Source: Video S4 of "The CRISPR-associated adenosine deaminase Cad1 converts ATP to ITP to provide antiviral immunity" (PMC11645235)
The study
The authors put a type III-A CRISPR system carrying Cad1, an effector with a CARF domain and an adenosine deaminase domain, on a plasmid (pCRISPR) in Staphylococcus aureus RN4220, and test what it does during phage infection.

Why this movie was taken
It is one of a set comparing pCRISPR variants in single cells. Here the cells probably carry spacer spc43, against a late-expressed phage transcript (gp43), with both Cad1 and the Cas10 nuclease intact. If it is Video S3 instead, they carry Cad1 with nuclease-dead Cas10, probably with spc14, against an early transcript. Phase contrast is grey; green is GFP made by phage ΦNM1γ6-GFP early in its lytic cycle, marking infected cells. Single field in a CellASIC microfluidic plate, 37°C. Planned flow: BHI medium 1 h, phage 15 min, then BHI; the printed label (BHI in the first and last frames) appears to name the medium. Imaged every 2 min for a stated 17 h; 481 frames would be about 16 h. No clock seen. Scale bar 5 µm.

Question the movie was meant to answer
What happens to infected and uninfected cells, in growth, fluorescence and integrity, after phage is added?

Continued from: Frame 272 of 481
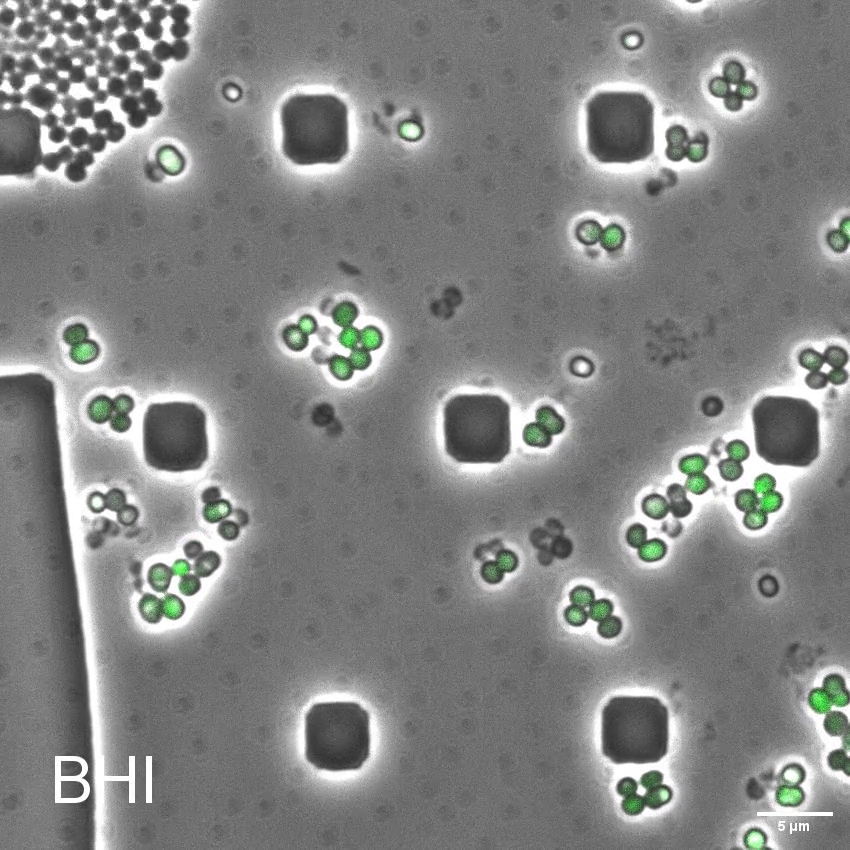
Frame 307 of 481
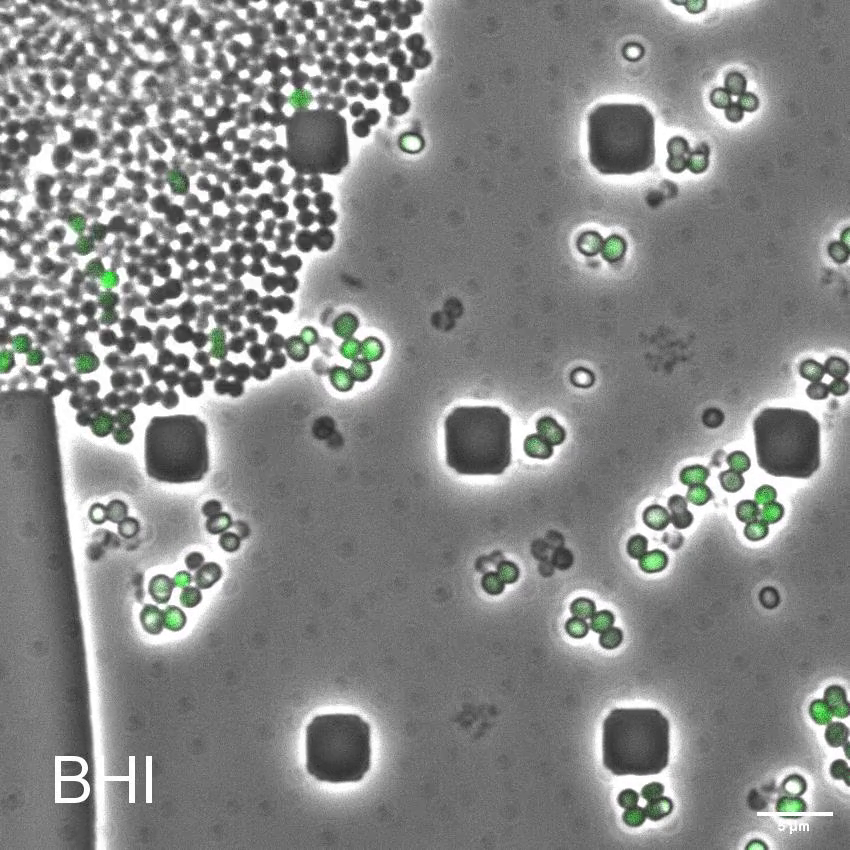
The GFP-negative population keeps multiplying and overruns the arrested cells. Its edge moves roughly 15 µm in 70 minutes, close to its earlier pace, as division packs cells behind it and pushes the front past the upper middle post. The front swallows the oval GFP-positive cell between the upper left and upper middle posts, the pair above the chamber corner and the trio beside its post, then touches the central cluster.

Many other GFP-positive cells within the sheet enter already fluorescent and are carried outward, as expected of arrested cells swept in from out of view. One behaves differently: a cell near the front, between the same two posts, is barely fluorescent about 12 minutes in, then its GFP climbs roughly 15-fold over 30 minutes while its neighbours stay dark. It lies in the sharply focused edge layer, so fresh phage expression, probably from a late infection, is the likeliest reading. The regrowing population is therefore probably not uniformly resistant. This cell does not lyse in the interval and no patch of GFP spreads from it, which fits defence that holds phage back, but does not prove it.

Ahead of the front, infected survivors still do not divide about nine hours after phage arrival. GFP weakens in the cross-shaped four, perhaps through slow leakage, protein loss or bleaching.

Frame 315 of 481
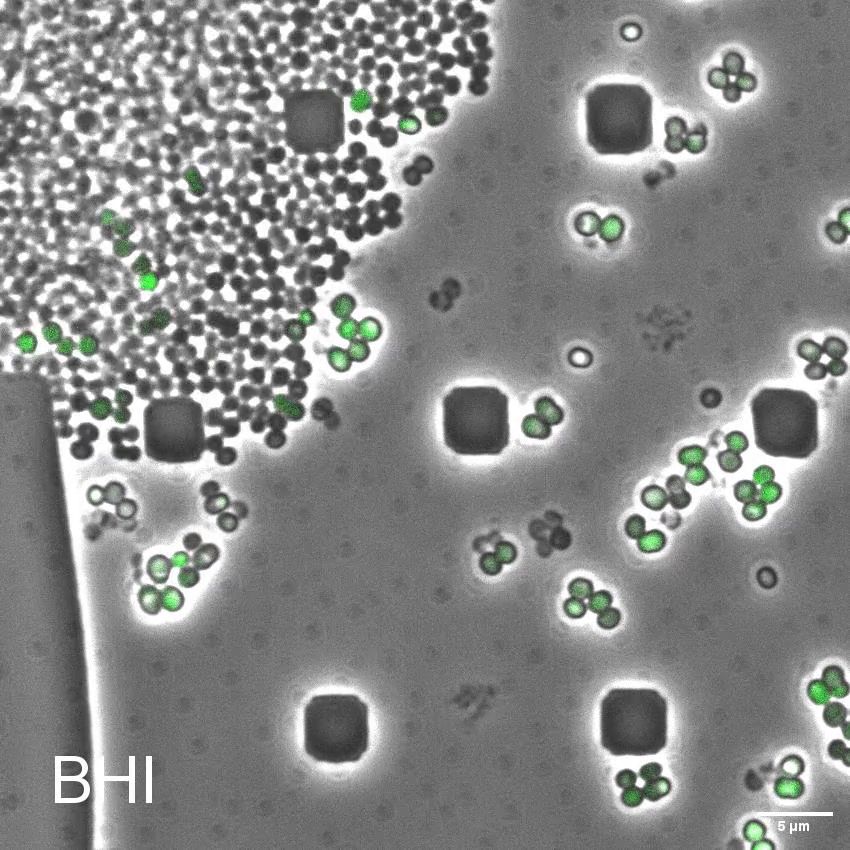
The GFP-negative cells keep dividing, and growth throughout the sheet, not only at its rim, pushes the front about 4 to 5 µm in 16 minutes, slightly faster than before. The passive GFP-positive cells show this, once the shared stage shift is discounted: a doublet deep in the sheet moves under 2 µm, the chain's bright cell about 3 µm, and a doublet near the edge about 7 µm. Such a gradient is expected when every layer adds cells behind the next. The same flow pulls two dim cells off the lower end of the chain and turns them sideways.

The central cluster barely moves as dark cells wrap its flank, so its members are probably stuck to or wedged in the chamber. The oval GFP-positive cell by the upper middle post is now engulfed.

No further dark neighbour gains GFP, even in contact with arrested cells, so phage spread is at most rare here. Ahead of the front, the cross-shaped four remains undivided.

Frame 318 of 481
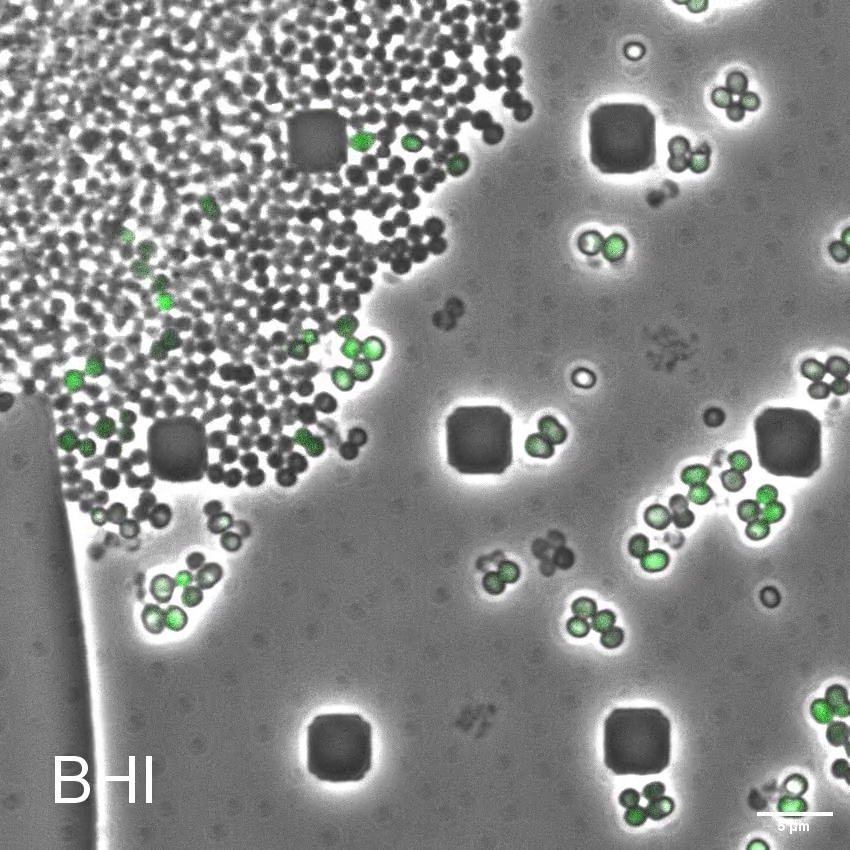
The dividing GFP-negative cells are now pushing in bursts as well as steadily. In about 6 minutes the open front advances roughly 2 µm, near its earlier pace, but between the chamber corner and the lower post the packed cells surge. Of four GFP-positive cells just above that corner, two are probably carried about 5 µm around it within a single 2-minute step, while their companions move about 3 µm and stay behind. That is too fast for local growth. Pressure from division probably built up against the wall until a jam gave way, although medium flow may have helped. The released dark cells reach the three pale cells below.

By the upper post, one arrested cell slides down the post's side and another is swept outward. The central cluster stays fixed. A few loose dark pairs shift or appear at the edge, so some cells are probably shed.

No dark neighbour gains GFP, and the infected cells ahead of the front still do not divide.

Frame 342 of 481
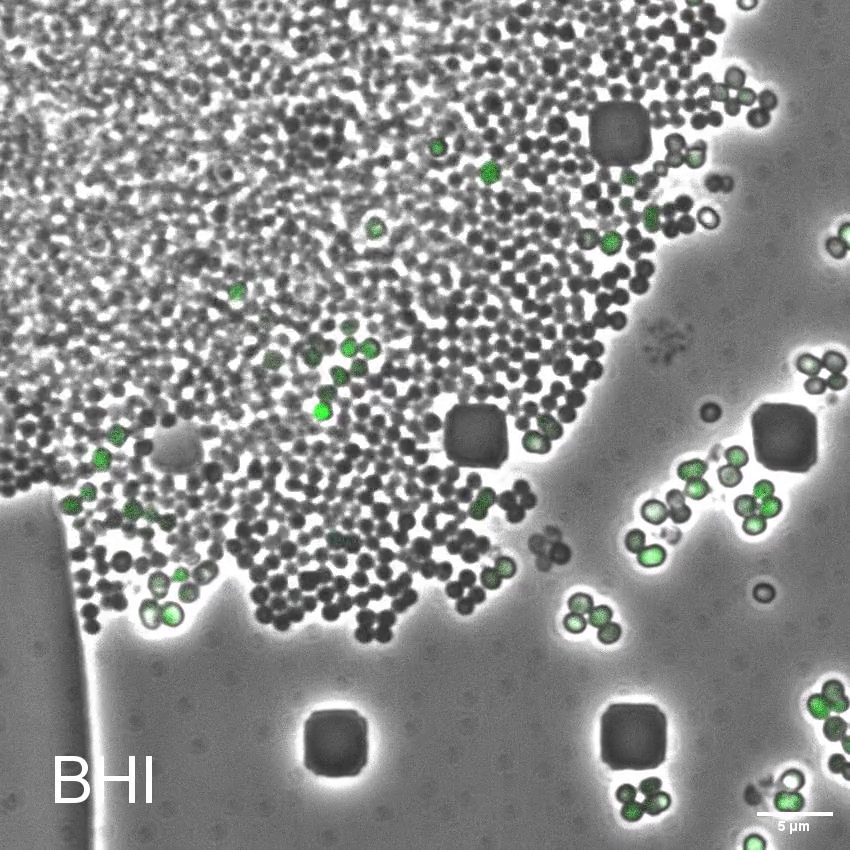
The GFP-negative cells keep dividing, and their crowding now seems to push them vertically as well as outward. The front advances about 10 to 14 µm in 48 minutes, its recent pace. Deep in the sheet, the upper left post gradually fades until cocci appear in its place, the lower post turns pale, and cells spread over the chamber-wall corner. Growth pressure has probably lifted the flexible ceiling, letting cells wedge into gaps that were closed, although stacking and focus make this harder to judge.

The infected cells respond only passively. The bright chain cell is carried about 12 µm to the central cluster, which stays pinned as dividing cells close around it. The front reaches the cross-shaped four and the pair by the central post; neither has added cells. Their arrest alongside active neighbours, in the same medium, points to a cause inside the cells. Faint GFP emerges beneath the upper right post in the last few minutes, too briefly to tell a new infection from a cell coming into focus. No patch of GFP spreads, though resistant neighbours could hide phage release.

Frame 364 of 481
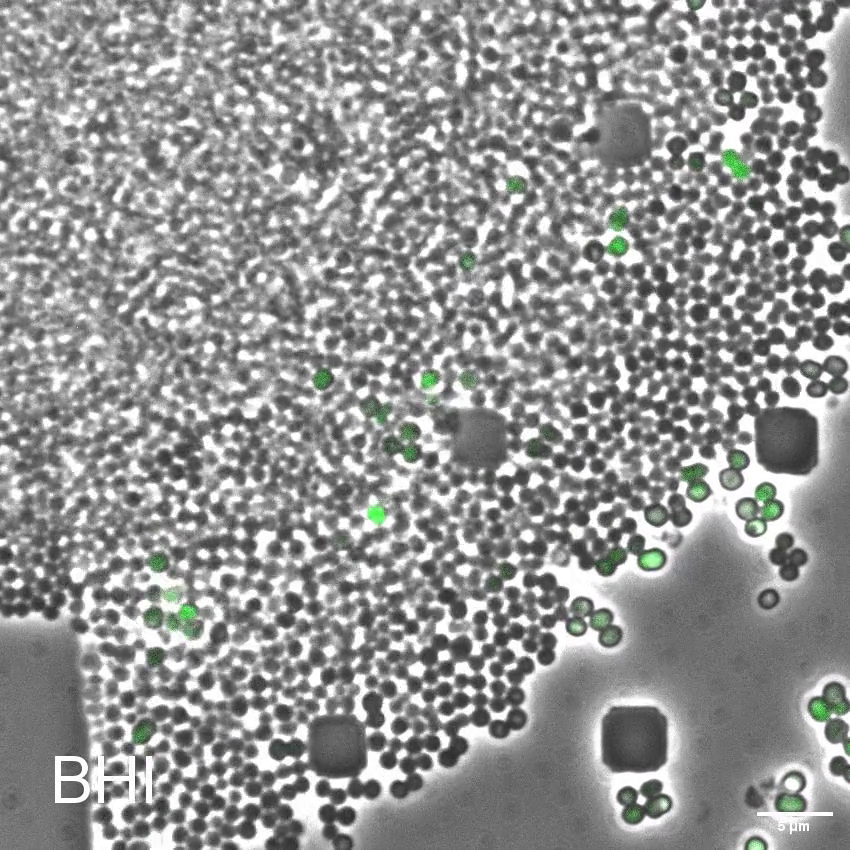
The GFP-negative cells keep multiplying, moving the front another 12 to 14 µm in 44 minutes. Their pressure now deforms more of the chamber: cocci replace the upper left post, the central and upper posts turn pale as packing builds around them, and cells spread about 8 µm over the wall corner. This strengthens the idea that growth lifts the ceiling.

Flow within the sheet remains uneven. The central cluster is no longer pinned: it stretches apart and drifts roughly 5 µm, whereas a GFP-positive cell near the upper post barely moves. A dark tetrad newly lying ahead of the front was probably shed.

The cross-shaped four and the pair by the central post are now engulfed but have not divided, about 11 hours after phage arrival. Close beside them, phage expression has probably restarted: a doublet carried past the upper right post, only faintly fluorescent at the start, brightens roughly tenfold over the interval, while the nearby cross-shaped four dims. A steady rise in one doublet fits late infection or renewed expression far better than focus. No GFP yet spreads to its neighbours.

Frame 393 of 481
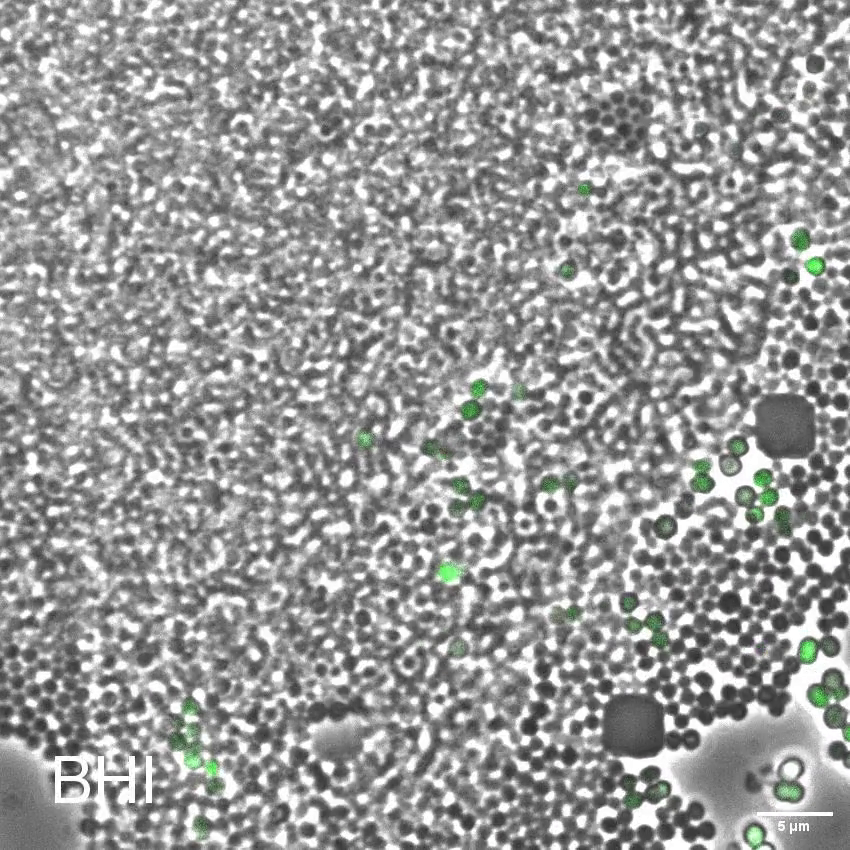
The GFP-negative cells keep multiplying, and their collective pressure now opens new space as well as driving the front another 15 µm or so in 58 minutes. Within about 30 minutes cocci replace the central and upper posts; the lower post turns pale and shrinks later, once dense layers have built up behind it. That inside-to-outside order strengthens the idea that growth lifts the ceiling, letting cells squeeze beneath the posts and stack.

A late phage cycle now ends in lysis. The doublet near the upper right post keeps brightening for about 10 minutes, then loses all GFP within one 2-minute step and leaves a pale remnant that soon disappears. A steady rise followed by sudden emptying matches the first wave of lysis, so phage can still complete its programme in an occasional cell, probably one that escaped or lost defence. No neighbour gains GFP promptly.

Infected cells elsewhere ride along or act as obstacles. The oval GFP-positive cell at the edge hardly moves for half an hour, then jumps about 5 µm within 8 minutes, probably as a jam releases. The cluster below the right-hand post stays fixed while dark cells flow around it. A dim pair beside it was carried in, not newly infected. Trackable infected groups still do not divide about 12 hours after phage arrival.

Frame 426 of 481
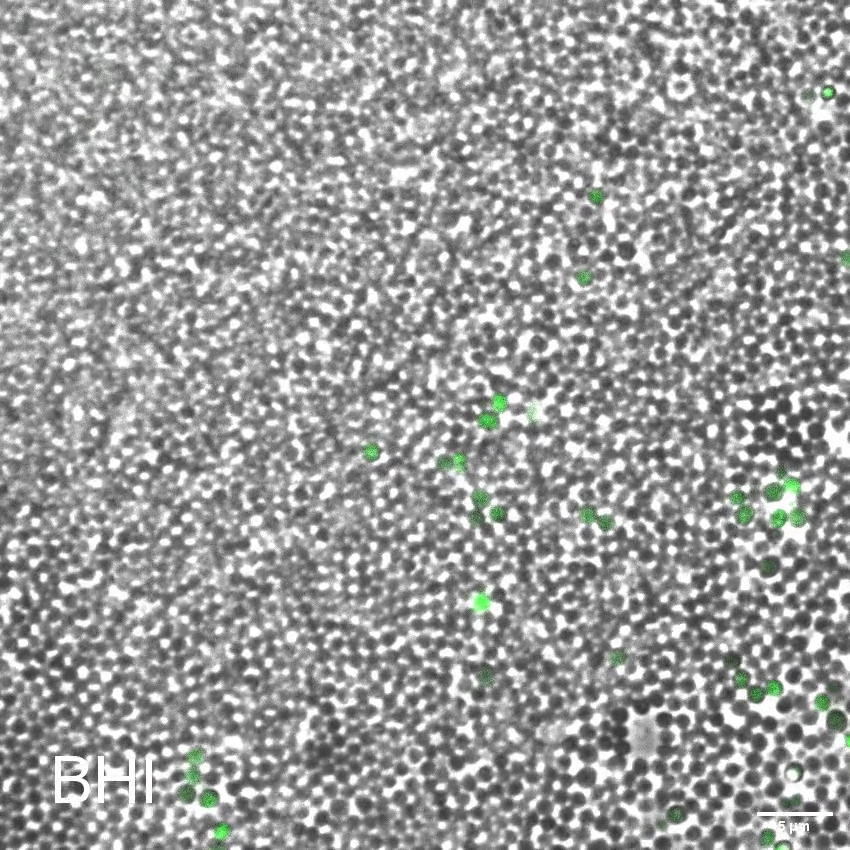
The GFP-negative cells have filled the open chamber, and their sideways flow is stalling. The four-cell infected group near the lower post is carried about 6 µm in the first 22 minutes, while dark cells close the remaining wall gaps, then only about 2 µm over the next 44 minutes. The bright cell deeper in the sheet nearly stops. Growth probably turns upward: after the slowdown begins, the right-hand post pales and is replaced by cocci, and the lower post shrinks. Crowding or local nutrient depletion may also slow division, but cell production cannot be counted here.

About 13 hours after phage arrival, the trackable infected doublet and trio keep their numbers. A pale cell below the right-hand cluster turns dark, and scattered GFP cells brighten as focus sharpens, so paleness alone was weak earlier evidence for lost turgor. One small cell near the far edge, barely fluorescent at first, brightens several-fold over about 40 minutes and then levels off without lysing. Fresh phage expression that then stalls would fit and its site lies only several micrometres from the doublet that burst earlier, but sharpening focus may also contribute. No patch of GFP spreads.

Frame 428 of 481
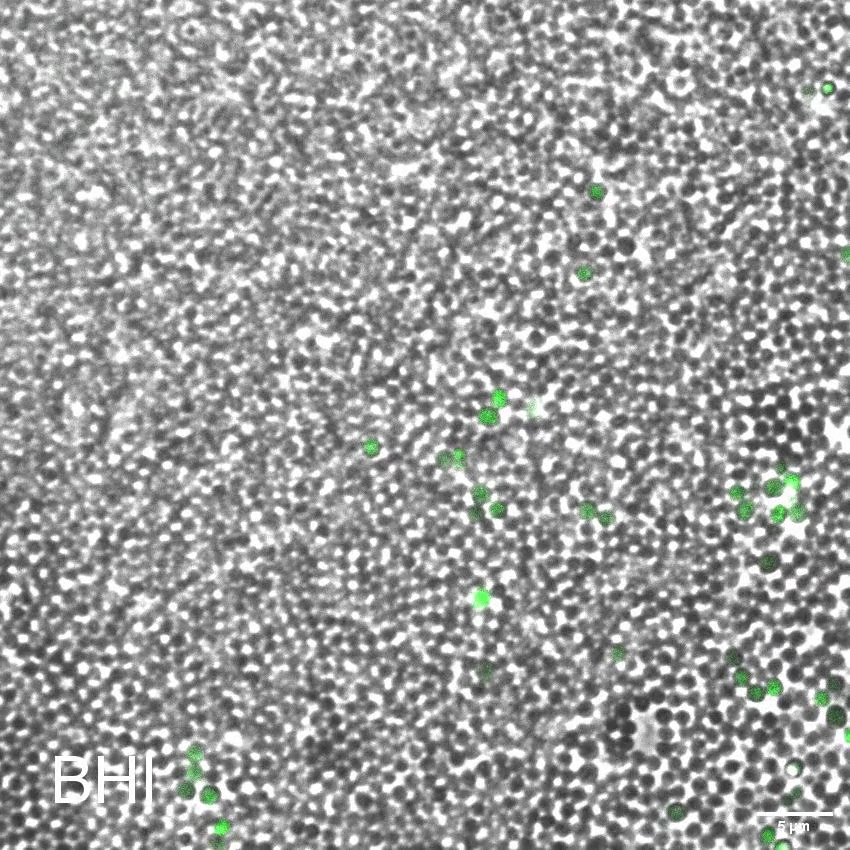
The sheet stays jammed over these 4 minutes. Once the shared stage shift is removed, most GFP-positive cells, including the bright one and the groups nearest it, hold their positions to within a fraction of a cell width. The main local change is at the lower post, where dark cocci press inward and its pale remnant becomes narrower and ragged. That fits continued growth prising the ceiling up a little further. The lower cells of the short GFP-positive chain nearby also shift by about a quarter of a micrometre, too little to tell active pushing from settling.

About 13 hours after phage arrival, every clearly trackable infected cell can be matched one to one: none divides or lyses, and no dark neighbour gains GFP. Two frames of stasis are too short to test for slow recovery or to separate Cad1-driven ATP loss from phage damage, and division in the crowded dark cells cannot be counted here.

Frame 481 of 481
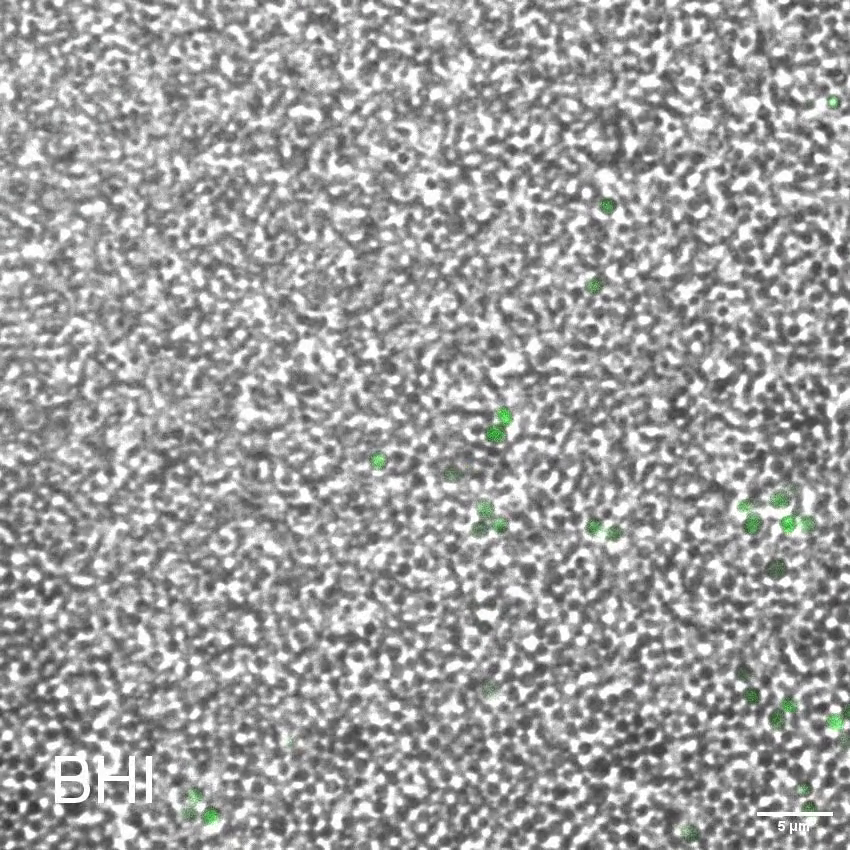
The GFP-negative cells have locked into a layered mass. Over 106 minutes, once shared drift is removed, most GFP-positive cells move less than about 1 µm relative to one another. The lower post's last remnant gives way to cocci within 18 minutes, gaps around the right-hand cluster fill, and cell outlines later blur across the sheet. Upward growth and stacking fit, though focus drift may add to the blur. Crowding or nutrient shortage may also be slowing division.

A few infected cells still fail, long after the first wave. The right-hand cluster's brightest cell loses nearly all GFP within one 2-minute step about 32 minutes in, and the bright cell deeper in the sheet does so about 60 minutes in, leaving an empty gap while its neighbours stay put and in focus. Such sudden loss points to lysis or envelope rupture rather than drift out of focus. Two dimmer cells disappear later, less clearly.

About 15 hours after phage arrival, the remaining trackable infected cells have not multiplied, and no patch of GFP spreads. The population has regrown without visible recovery of those cells. This fits Cad1-mediated abortive defence, but without matched controls, Cas10 cutting, phage damage and resistant regrowth remain possible contributors.

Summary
These *S. aureus* cells begin uninfected and divide about once every 48 minutes in BHI. Phage medium is labelled from about 60 to 76 minutes, and GFP appears about 16 minutes after that label starts, soon in nearly all growing cells. From about 1.7 h some infected cells lyse, mostly 25 to 65 minutes after GFP appears. The rest stay phase-dark and GFP-positive, enlarge slightly for up to an hour, then stop growing and multiplying. Over later hours a few shrink, pale, lose GFP or burst.

At about 8 h a GFP-negative population enters from out of view. Its division drives it across the field by about 14 h, then it packs into layers until 16 h. The infected cells are carried or engulfed without visibly recovering, while an occasional cell within the regrowing sheet newly lights up.

The likely mechanism is known from other work: guide RNA recognises phage transcript, Cas10 cuts DNA and makes cyclic oligoadenylates, and Cad1 then converts ATP to ITP [PMC12669630]. Effectors of this kind are needed, and arrest infected cells, when the target is expressed late [PMC12715507]. None of these molecular steps is visible here.

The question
Infected cells light up, then either lyse or enter lasting arrest with mostly intact bodies (frames 52 to 212). The cross-shaped four stays four from frame 112 until engulfed by frame 364. One infected oval does separate into two cells (frames 254 to 255), probably along a septum built before arrest. Cells that grow later are almost all GFP-negative, but spread is not absent: one sheet cell lights up and persists (frames 278 to 307), and a doublet brightens and then bursts (frames 342 to 370).

The movie therefore answers growth and fluorescence clearly until crowding, but integrity only partly, because optics alter paleness and GFP rules out only large leaks. By frame 481 stacking hides individual fates. It does not show that Cad1 causes the arrest or how the regrowing cells escaped. Companion movies range from near-complete lysis without regrowth (MMC3) to mostly uninterrupted growth (MMC4), but their captions do not name the constructs, so they are not matched controls.

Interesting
1. Attached relatives have opposite fates: in the four-cell cluster by the upper middle post, one survives while the others lyse (frame 112). Infection timing, phage number or Cad1 level may decide this. The split is clear, its cause a guess. Labelled phage, a Cad1 fusion and varied phage dose would test it.

2. Arrest seems to freeze cells with finished septa: one half of a doublet empties while the other keeps GFP (frames 232 to 233). Late wall splitting may be mechanical and need little energy. The events are clear, the mechanism a guess. Wall and membrane dyes would test it.

3. Isolated, undivided cells stay GFP-negative while visible. They may be dying or dormant and unable to support phage expression. Viability dye and labelled phage would help.

4. Rare late GFP rises show that regrowing cells are probably not all resistant, yet no spreading plaque forms. Infected cells may release little phage, or most regrowers may resist or be defended. Depth and washing could hide some spread. Plaque counts from the outflow, fresh phage challenge and sequencing of regrowers would separate these.

